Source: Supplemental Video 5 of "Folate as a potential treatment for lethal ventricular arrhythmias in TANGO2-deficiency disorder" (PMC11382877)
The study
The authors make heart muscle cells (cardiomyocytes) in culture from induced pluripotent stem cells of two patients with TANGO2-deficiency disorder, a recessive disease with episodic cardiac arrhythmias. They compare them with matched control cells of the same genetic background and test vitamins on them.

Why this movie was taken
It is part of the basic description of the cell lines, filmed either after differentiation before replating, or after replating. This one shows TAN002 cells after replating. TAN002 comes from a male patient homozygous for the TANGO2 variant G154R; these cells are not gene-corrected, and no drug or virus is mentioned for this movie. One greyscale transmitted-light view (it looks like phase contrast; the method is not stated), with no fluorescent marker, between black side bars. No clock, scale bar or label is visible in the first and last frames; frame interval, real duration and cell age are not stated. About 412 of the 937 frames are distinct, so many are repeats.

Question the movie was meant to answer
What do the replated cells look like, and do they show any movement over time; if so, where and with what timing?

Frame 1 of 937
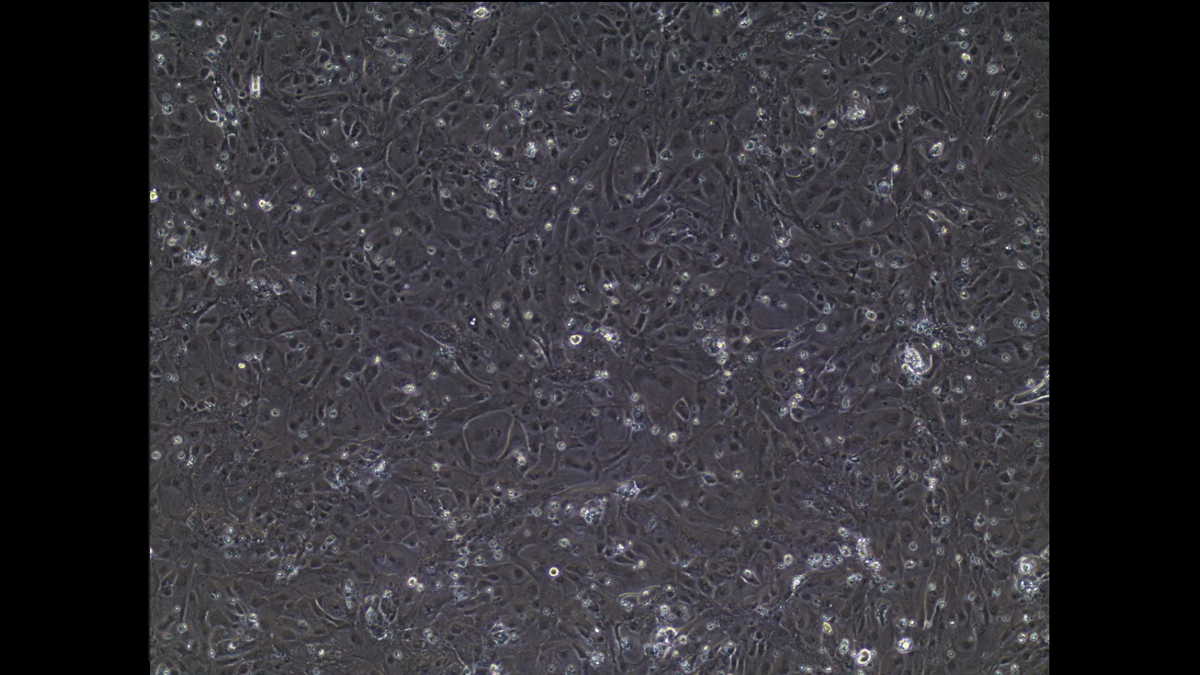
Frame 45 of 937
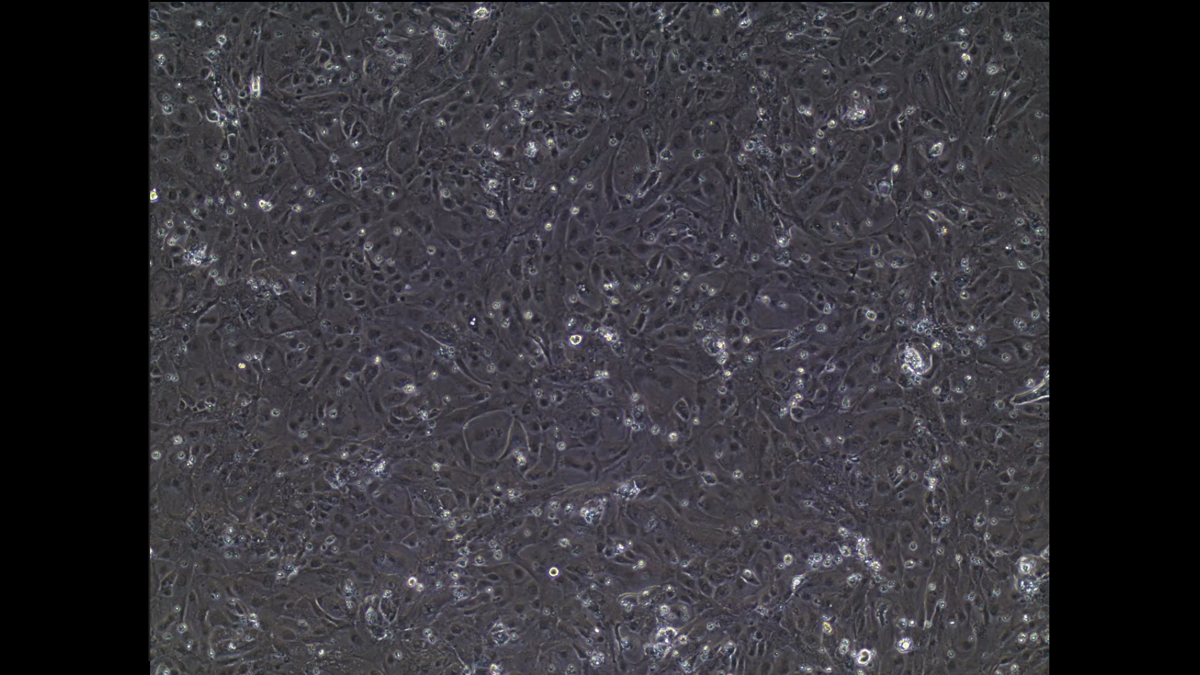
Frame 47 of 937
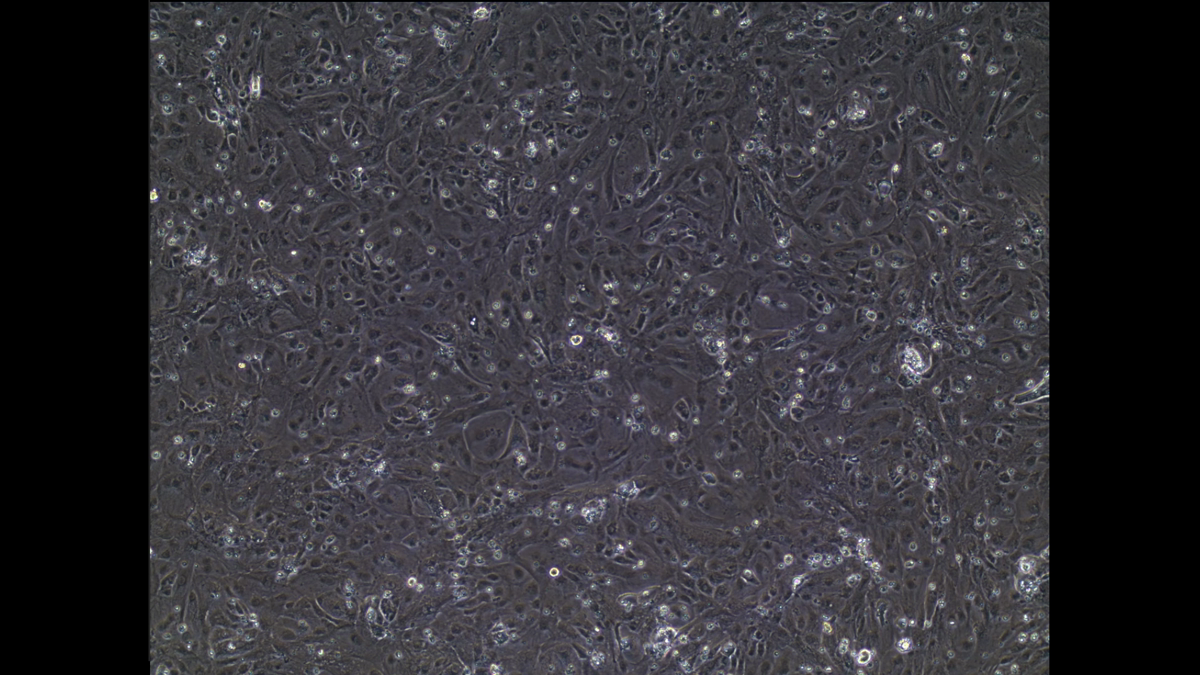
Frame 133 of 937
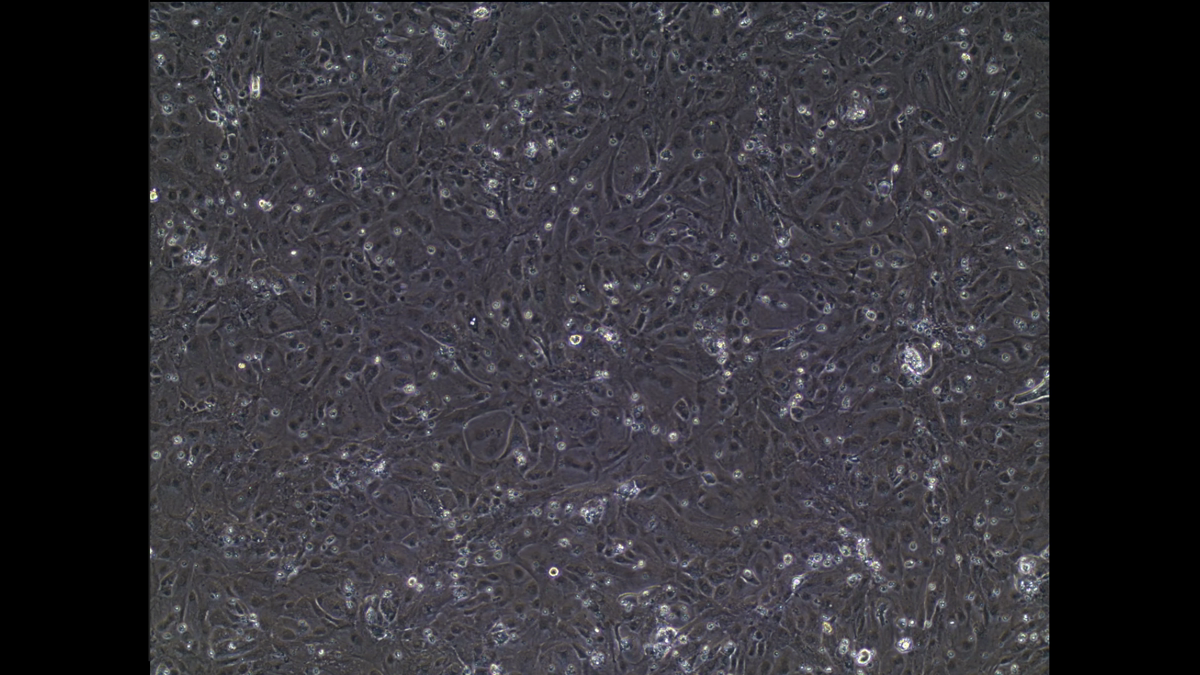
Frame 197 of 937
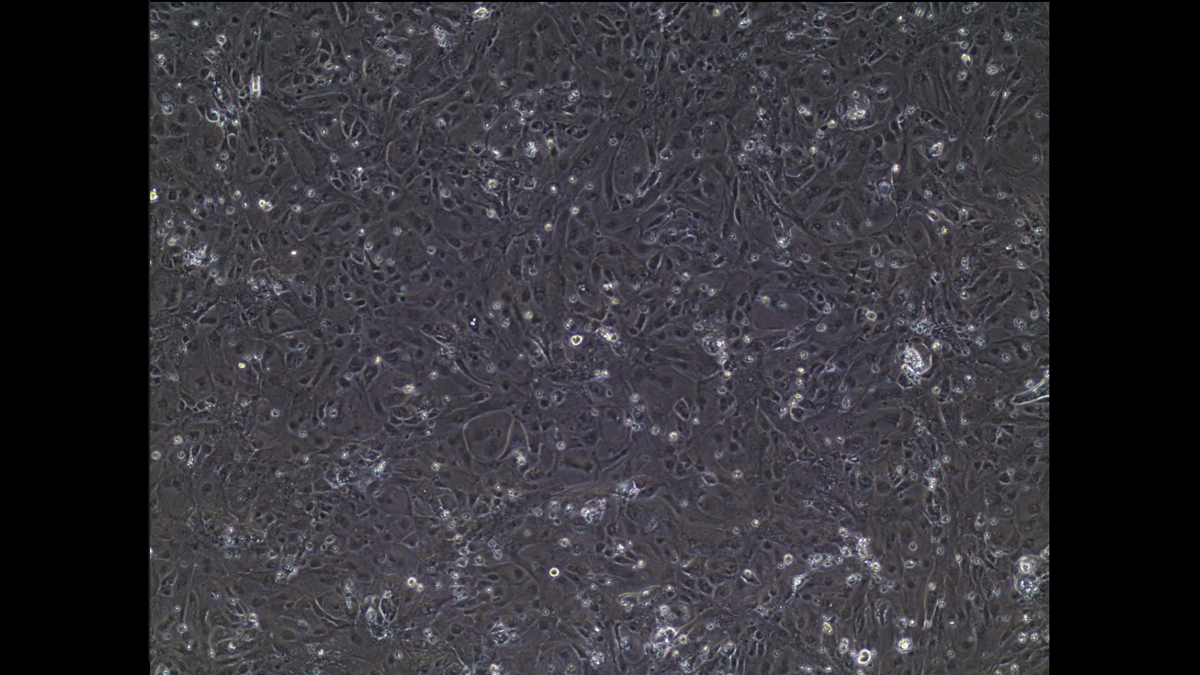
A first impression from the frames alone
Local twitch follows the sheet beat at a nearly fixed delay, in some cycles only. In the notes, this spot moves alone near frames 31, 145, 311, 751 and 895. Measured from the preceding sheet onset, the four datable twitches come about 98, 114, 108 and 102 frames later, roughly two thirds to three quarters of the way through each cycle. No twitch was found after the beats at 345 and 495. A cell with its own free-running clock should scatter over the cycle, so this clustering suggests that the twitch is triggered by the previous beat. Known from other work: spontaneous store calcium release after a beat (a delayed aftercontraction) comes at a characteristic delay and can fail in some cycles. Alternatives are a weakly coupled cell locked intermittently to the sheet, or chance with four events. The movements are very small and cannot be confirmed by eye in the contact sheets. Any link to G154R is a guess.

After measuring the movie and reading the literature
Single heart cells twitch alone between beats
In a beating sheet of patient heart cells, one cell-sized spot really does twitch alone in five of seven rest periods, but its delay is looser than claimed once an omitted first twitch is counted, and lone movements between beats also occur in gene-corrected and gene-rescued sheets, so this is most likely ordinary uneven behaviour of cultured heart cells.

The finding says one spot in a sheet of TANGO2-G154R heart cells twitches alone, at a nearly fixed delay after the sheet beat, in some cycles only.

The cause cannot be tested here: there is no calcium, voltage or pacing. The fixed delay could be tested, and this movie does not support it.

The twitch is real in 5 of 7 cycles. A cell-sized patch at about (860,545) jumps by 0.2-0.7 px and returns, starting at frames 27, 141, 311, 749 and 891, while its surround stays nearly still. The first is weak. After the beats at 345 and 495 nothing comparable is seen. Codec refreshes do not produce it. The camera updates every 6-8 file frames, so timing is good to about 7 frames.

The delay is looser than claimed. The sheet beats every 148-152 frames. Four delays are about 96, 114, 106 and 98 frames; the omitted first twitch, with the rhythm carried back, came near 131. A lone twitch is visible only about 66-140 frames after a beat. Within that window the clustering has chance probability 0.02-0.03 for four events and 0.10-0.15 for five. Among four other foci active in most complete cycles of this movie, none had clustered delays.

The spot is not unique. Other places in the same sheet move alone late in the cycle, two of them in all seven cycles. Local events between beats are no rarer in one gene-corrected sheet and one rescued with normal TANGO2 (0.58 and 0.86 against 0.56 per 1000 tile-frames; 30 and 32 stationary foci against 16). Debris, relaxation and longer rest periods inflate these counts, and there is one field per line. Compact cell-sized twitches were confirmed by difference image in the rescued sheet; the corrected sheet's imaged focus is diffuse. The best fixed delay is a cell in the rescued sheet, 127-133 frames in 4 of 5 cycles, but it missed one, and an earlier step in another raises chance to 0.13.

The likeliest reading is ordinary unevenness of replated iPSC-cardiomyocytes: cells that contract alone late in the rest period and do not excite the sheet. Calcium release after a beat and a reset pacemaker remain open. Both are known: delayed afterdepolarizations in 3 of 16 control iPSC-cardiomyocytes, phase resetting in spheroids.

In the passages and figures examined, the source paper uses the videos only to show contraction. Its early depolarizations are electrical, come within about a second of the beat and are absent in TAN002c; its averaged calcium traces show no between-beat event. Imaging calcium and pacing at several rates would separate trigger from reset.

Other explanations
1. Delayed aftercontraction from spontaneous calcium release (the reader). For: late delay, 2 of 7 misses; some clustered foci in other movies. Against: delays 96-131 with all 5 events; 0 of 4 foci clustered in this movie; no calcium data; a reset pacemaker predicts the same. About 0.28.
2. Weakly coupled pacemaker cell reset or entrained by the sheet. For: other foci act every cycle, late; resetting and N:M locking are measured in hiPSC-CM spheroids. Against: complete misses need N:M locking or variable amplitude; entry of the beat unproven. About 0.32.
3. Free-running cell, with clustering made by the visible window. For: P 0.10-0.15 with 5 events. Against: intervals 114, 170, 438, 142 fit no obvious steady period (by inspection, not a formal fit). About 0.2.
4. Uneven late relaxation or pull from a neighbour. For: diffuse foci at the window's start in video 7. Against at the string: compact, abrupt, returns within one or two camera frames. About 0.1.
5. Codec, drift or focus artefact. Against: compact, repeated at one place in 5 cycles with blank surround. Under 0.05.
6. G154R effect. Against: no excess over corrected or rescued sheets, one field each. About 0.05.

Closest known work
Nearest: PMC3433449 (opened, passages). DADs in CPVT iPSC-cardiomyocytes, 6/14 mutant and also 3/16 control cells at baseline (1-2 per 60 beats in controls). Same: late events between beats, present in control cells. Differs: voltage and calcium in single cells, much rarer, no sheet.
PMC12900431 (opened, passages): phase resetting, N:M locking and modulated parasystole, hiPSC-CM spheroids. Same: mechanism of rival 2. Differs: optogenetic stimuli, spheroids.
PMC5805275 (opened, passages): MUSCLEMOTION; heterogeneous monolayer contraction; diastolic after-contractions in adult rabbit cells under isoprenaline. Same: video motion. Differs: no lone-cell timing in an iPSC-CM sheet in the passages read.
PMC4452796 (opening only): stability of spontaneous activity in neonatal rat monolayers.
LEFT AS NEW: only the unstained-video description of lone cells twitching between beats in TANGO2 sheets, in patient and control lines alike.

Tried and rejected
First placed the string directly under the clump (x 918-934, y 430-510): no clear twitch at the named frames; change maps located it at about (860,545). An automatic event list by local brightness change was swamped by the next sheet beat at phase 140-146. First load of the other movies ran out of memory. Drifting particles were flagged as foci, e.g. (200,20) and (400,290) in the main movie and the ring near (670,570) in video 7. In the blind list the string itself reached only 2 of 4 detectable complete-cycle twitches at the strict 0.15 px rule in the tile printed, (862,534): the one at 106 and the one at 749 clearly, the one at 141 only as its pre-step, and the last cycle is incomplete; so that rule is less sensitive than the tracking used for the onsets. The Ad-WT focus offered earlier as the tightest timing was narrowed after this test. Fast jitter at (526,630) in video 7 and drift at (454,162) in video 3 were not used.

